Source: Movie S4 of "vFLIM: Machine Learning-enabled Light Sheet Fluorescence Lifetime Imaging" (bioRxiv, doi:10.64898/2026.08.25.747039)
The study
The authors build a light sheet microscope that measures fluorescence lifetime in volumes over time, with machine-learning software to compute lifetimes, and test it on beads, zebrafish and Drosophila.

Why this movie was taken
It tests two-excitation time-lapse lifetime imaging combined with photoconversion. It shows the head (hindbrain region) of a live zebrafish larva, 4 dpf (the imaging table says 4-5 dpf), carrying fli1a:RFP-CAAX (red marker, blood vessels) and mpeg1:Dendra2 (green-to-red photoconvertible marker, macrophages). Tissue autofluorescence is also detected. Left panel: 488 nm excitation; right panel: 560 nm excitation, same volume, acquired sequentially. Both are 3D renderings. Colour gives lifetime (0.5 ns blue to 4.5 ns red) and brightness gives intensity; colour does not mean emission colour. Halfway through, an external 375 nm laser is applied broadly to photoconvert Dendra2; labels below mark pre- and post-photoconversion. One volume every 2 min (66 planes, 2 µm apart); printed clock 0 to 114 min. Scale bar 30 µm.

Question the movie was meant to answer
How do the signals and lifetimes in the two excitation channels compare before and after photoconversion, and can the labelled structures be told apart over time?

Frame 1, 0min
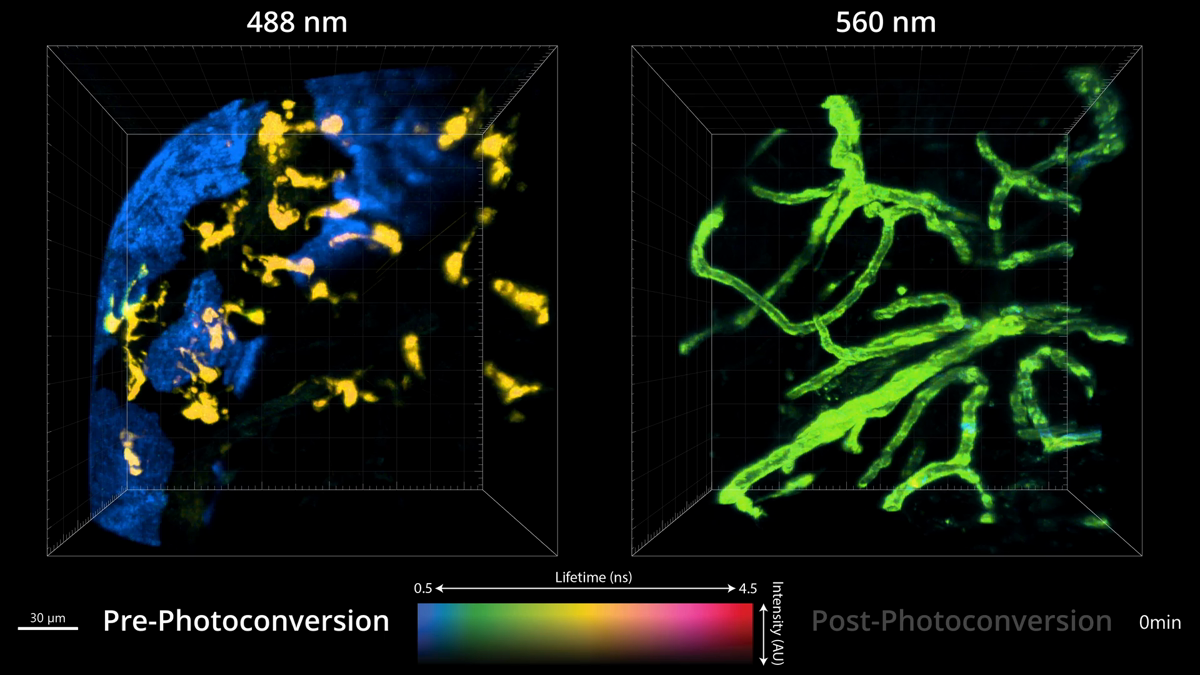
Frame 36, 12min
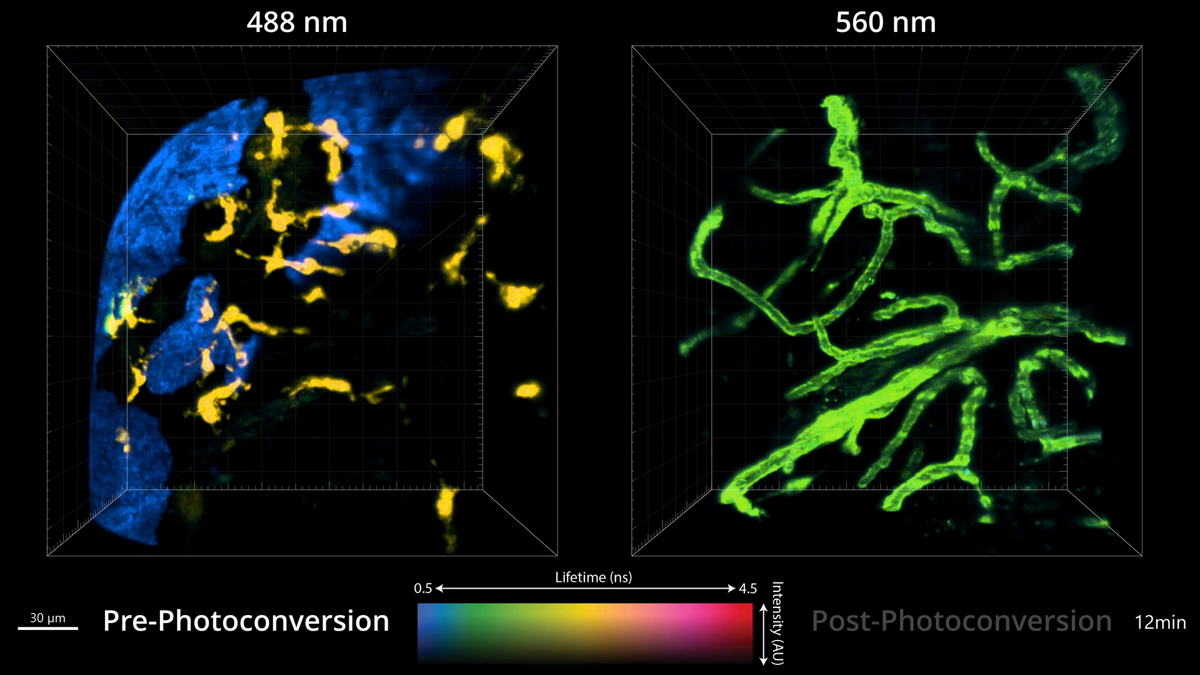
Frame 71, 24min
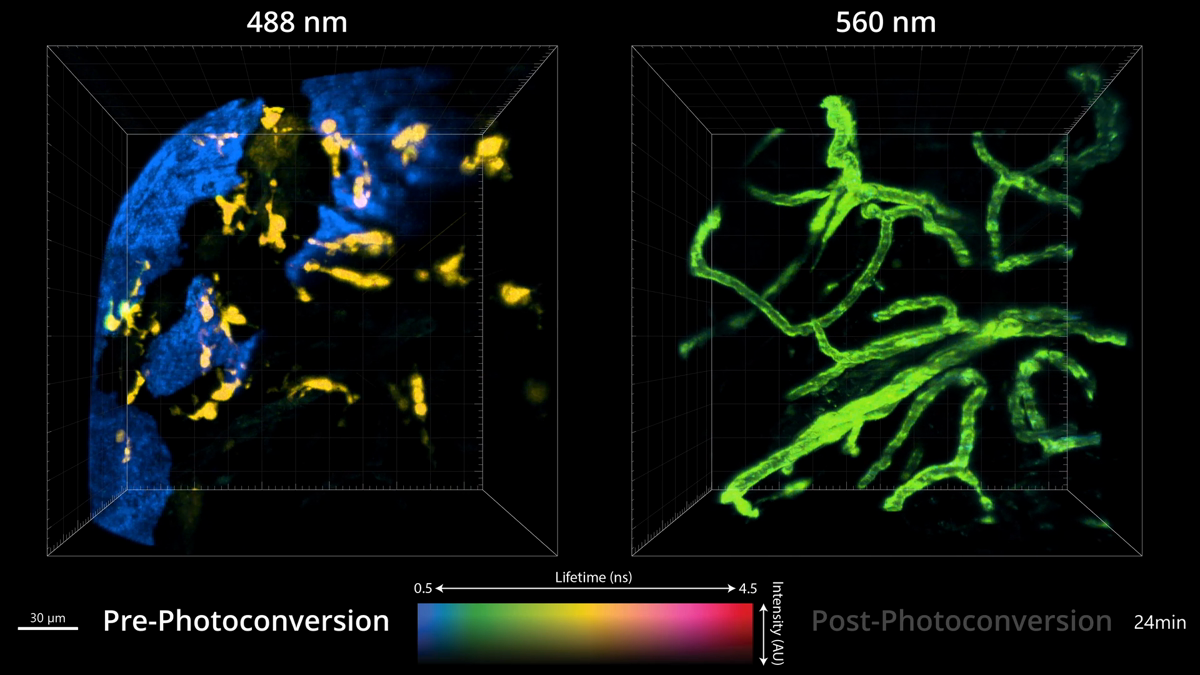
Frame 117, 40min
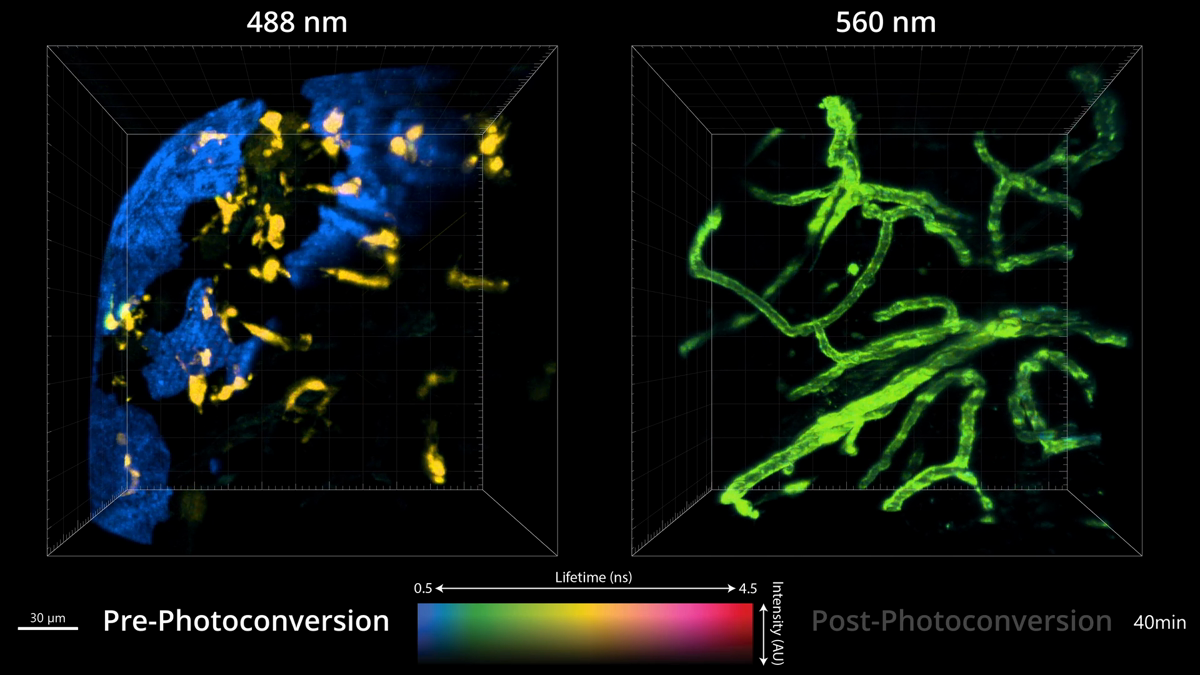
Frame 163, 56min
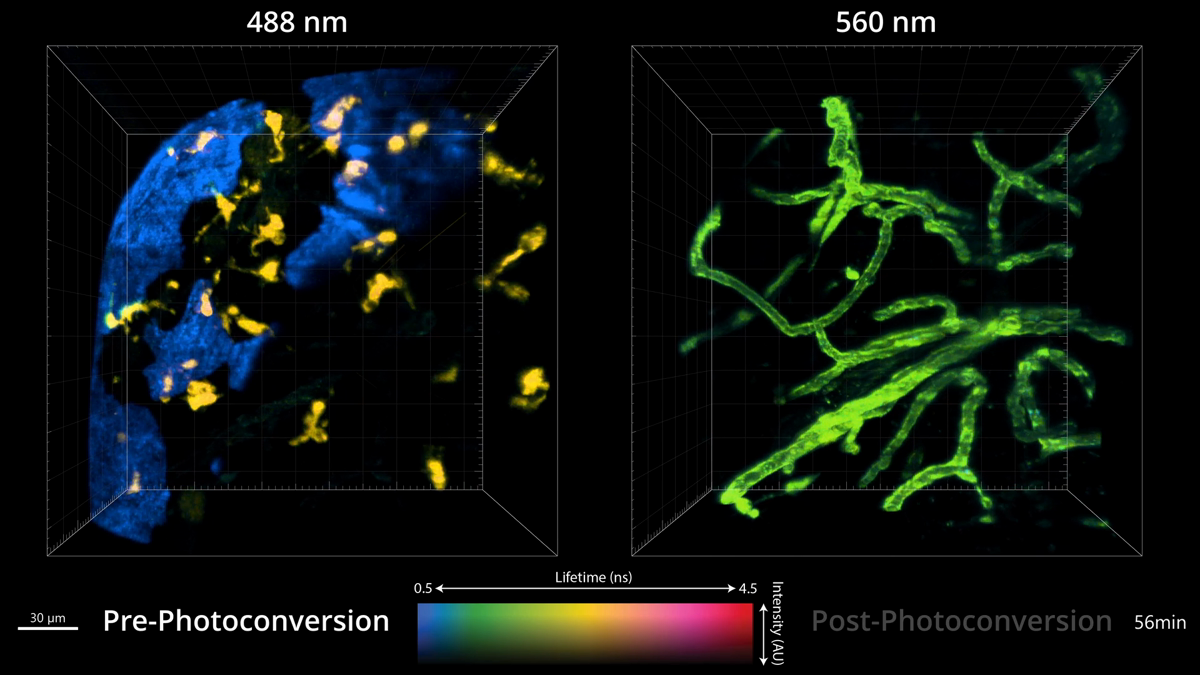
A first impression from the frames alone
One macrophage carries a vessel-lifetime 560 nm signal before photoconversion and keeps an intermediate lifetime afterwards. Seen: from 0 min this is the only macrophage with a clear 560 nm spot. The spot moves with the cell and reads near 1.5 ns, like endothelium. After the violet exposure it reads about 2.3-2.5 ns while neighbouring macrophages read about 2.9-3.4 ns, and at times it sits in one lobe of the cell. Inference: RFP-bearing endothelial membrane held in a phagosome and mixed with red Dendra2 would give this pattern. Alternatives are a cell expressing both fli1a and mpeg1, long-lived autofluorescent cargo, or two touching cells. If it is cargo, two-excitation lifetime imaging is picking out one phagocyte that has eaten vessel material without a dedicated label.

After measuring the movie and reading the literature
One macrophage carries blood-vessel-coloured material
In one live zebrafish larva, a single brain macrophage among about twenty measured contains or holds a compact lump whose red-channel lifetime matches the vessel walls; it has most likely eaten vessel-cell material, but the eating was not seen.

The tests that would settle this cannot be run on a rendered movie: single planes, RFP-negative siblings, a lysosome marker, and footage of the uptake. What follows is one cell in one larva.

The sighting is real. Before the violet exposure, a lump about 7 µm across shines under 560 nm excitation in one Dendra2 macrophage at 26 of 29 time points, at 1.2-1.7 ns, the range of the vessel walls. In 240 macrophage measurements at eight times, this cell ranks first at eight of eight, with 95th-percentile brightness 214-232 against 114 for the best other. Macrophages lying over vessels could not be judged.

After conversion, other macrophages read about 3.2 ns. The target has a part at 3.0-3.3 ns and a part at 2.3-2.7 ns at 29 of 29 times, the second lying where the lump had been. The first reader's "at times in one lobe" is too weak: it is always confined to part of the cell.

Engulfed vessel-cell material fits best, at about 0.55. The processes show no 560 signal above background at four of four times before conversion, yet are visible once Dendra2 is red. When the parts separate at 86 min, the intermediate one still contains Dendra2.

Several results go the other way. No bite is seen. The signal does not fade; it is higher after 38 min than before 20 min. At 10-20 min the lump lies in a Dendra2-poor zone beside the body, which would suit an attached fragment. A process at 74 min has intermediate lifetime, which would suit a cell expressing both transgenes.

Continuity is also inferred. The lump is on the leading side at 11 of 11 times up to 20 min, but in a single approach to a vessel. Signal and body then nearly vanish at 30-34 min and return larger beyond the vessel. One cell passing through is likeliest, about 0.75; two different carriers are possible. I do not claim that the load was seen to go through first.

Fig. 4a prints this cell, unmarked; the text passages and supplement read do not mention it. Macrophages holding fli1-labelled endothelial material are known from zebrafish wounds (PMC6028026), and larval brain microglia clear apoptotic endothelium (PMC6031709). This is most likely another example. What is left as new is small: lifetime picks out the carrier without a cargo label, shown for one cell.

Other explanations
1. One cell expressing both transgenes, RFP-CAAX mostly on inner membranes, about 0.22. For: no fading, pink nucleus-like part free of RFP, yellow process at 74 min. Against: no 560 signal in processes at 4 of 4 pre-conversion times; 1 such cell only.

2. A separate fli1a cell or fragment attached to the macrophage, about 0.14. For: at 10-20 min the spot is beside the bright Dendra2 body. Against: at 29 of 29 post-conversion times both parts stay together, and the yellow part has Dendra2-like 488 lifetime. Brain lymphatic endothelial cells are described as distinct from macrophages (abstract only).

3. Autofluorescent cargo, about 0.07. Against: 488 lifetime in the spot at 36-56 min is Dendra2-like (2.66 ns), but bright Dendra2 could mask it; no RFP-negative fish to test.

4. Dendra2 already red before conversion, about 0.01: ordinary red Dendra2 reads about 3.2 ns, the spot 1.2-1.7 ns.

5. Rendering artefact, about 0.01: the spot moves on a black background before and after conversion.

Separate issue: two different 560-positive macrophages, one before 30 min and one after 36 min, about 0.25, because signal and body vanish and return larger.

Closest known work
Nearest: PMC6028026 (opened). Tg(fli:GFP);Tg(mpeg:mCherry) zebrafish wounds at 7 days: some macrophages contain phagocytosed GFP-tagged endothelial material; in late mouse wounds 19.3 % do. Same: promoter pair and appearance. Differs: wounded tissue, intensity only.

PMC6031709 (opened): 3-3.5 dpf larvae; microglia migrate to, engulf and clear apoptotic brain endothelial cells. Same: larval brain phagocytes and vessel-cell cargo. Differs: engulfment and fading seen; here neither.

PMC5493593 (opened): searched for phagocytosis, engulfment, fli1; only a reference-list hit. PMC5457137, PMC5423774 (abstracts): scavenging brain lymphatic endothelial or perivascular cells, relevant to rival 2. PMC11347991 (abstract): lifetime multiplexing, no cargo.

Left as new: lifetime marks the carrier without a cargo label, in 1 cell; a front-placed load during 1 approach to a vessel. My searches returned neither, which is weak evidence of absence.

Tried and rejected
Moving-spot search by percentile subtraction: swamped by vessel flicker and flow flashes; replaced by per-macrophage measurement off vessels. Weak 560 signal in other macrophages (brightness about 60-90, about 1.15 ns): leak or low-signal bias, far below the target. Blind vessel tip as source: end stays at x = 287-293 for 114 min, no retraction found. Panel misregistration: 1-2 px against a 8-12 px displacement at 8-20 min. Direction test after 36 min: no consistent lead. My first draft said the load is squeezed through ahead of the body and that one cell carries it for two hours; a check does not support stating either as seen, and both are now narrowed.

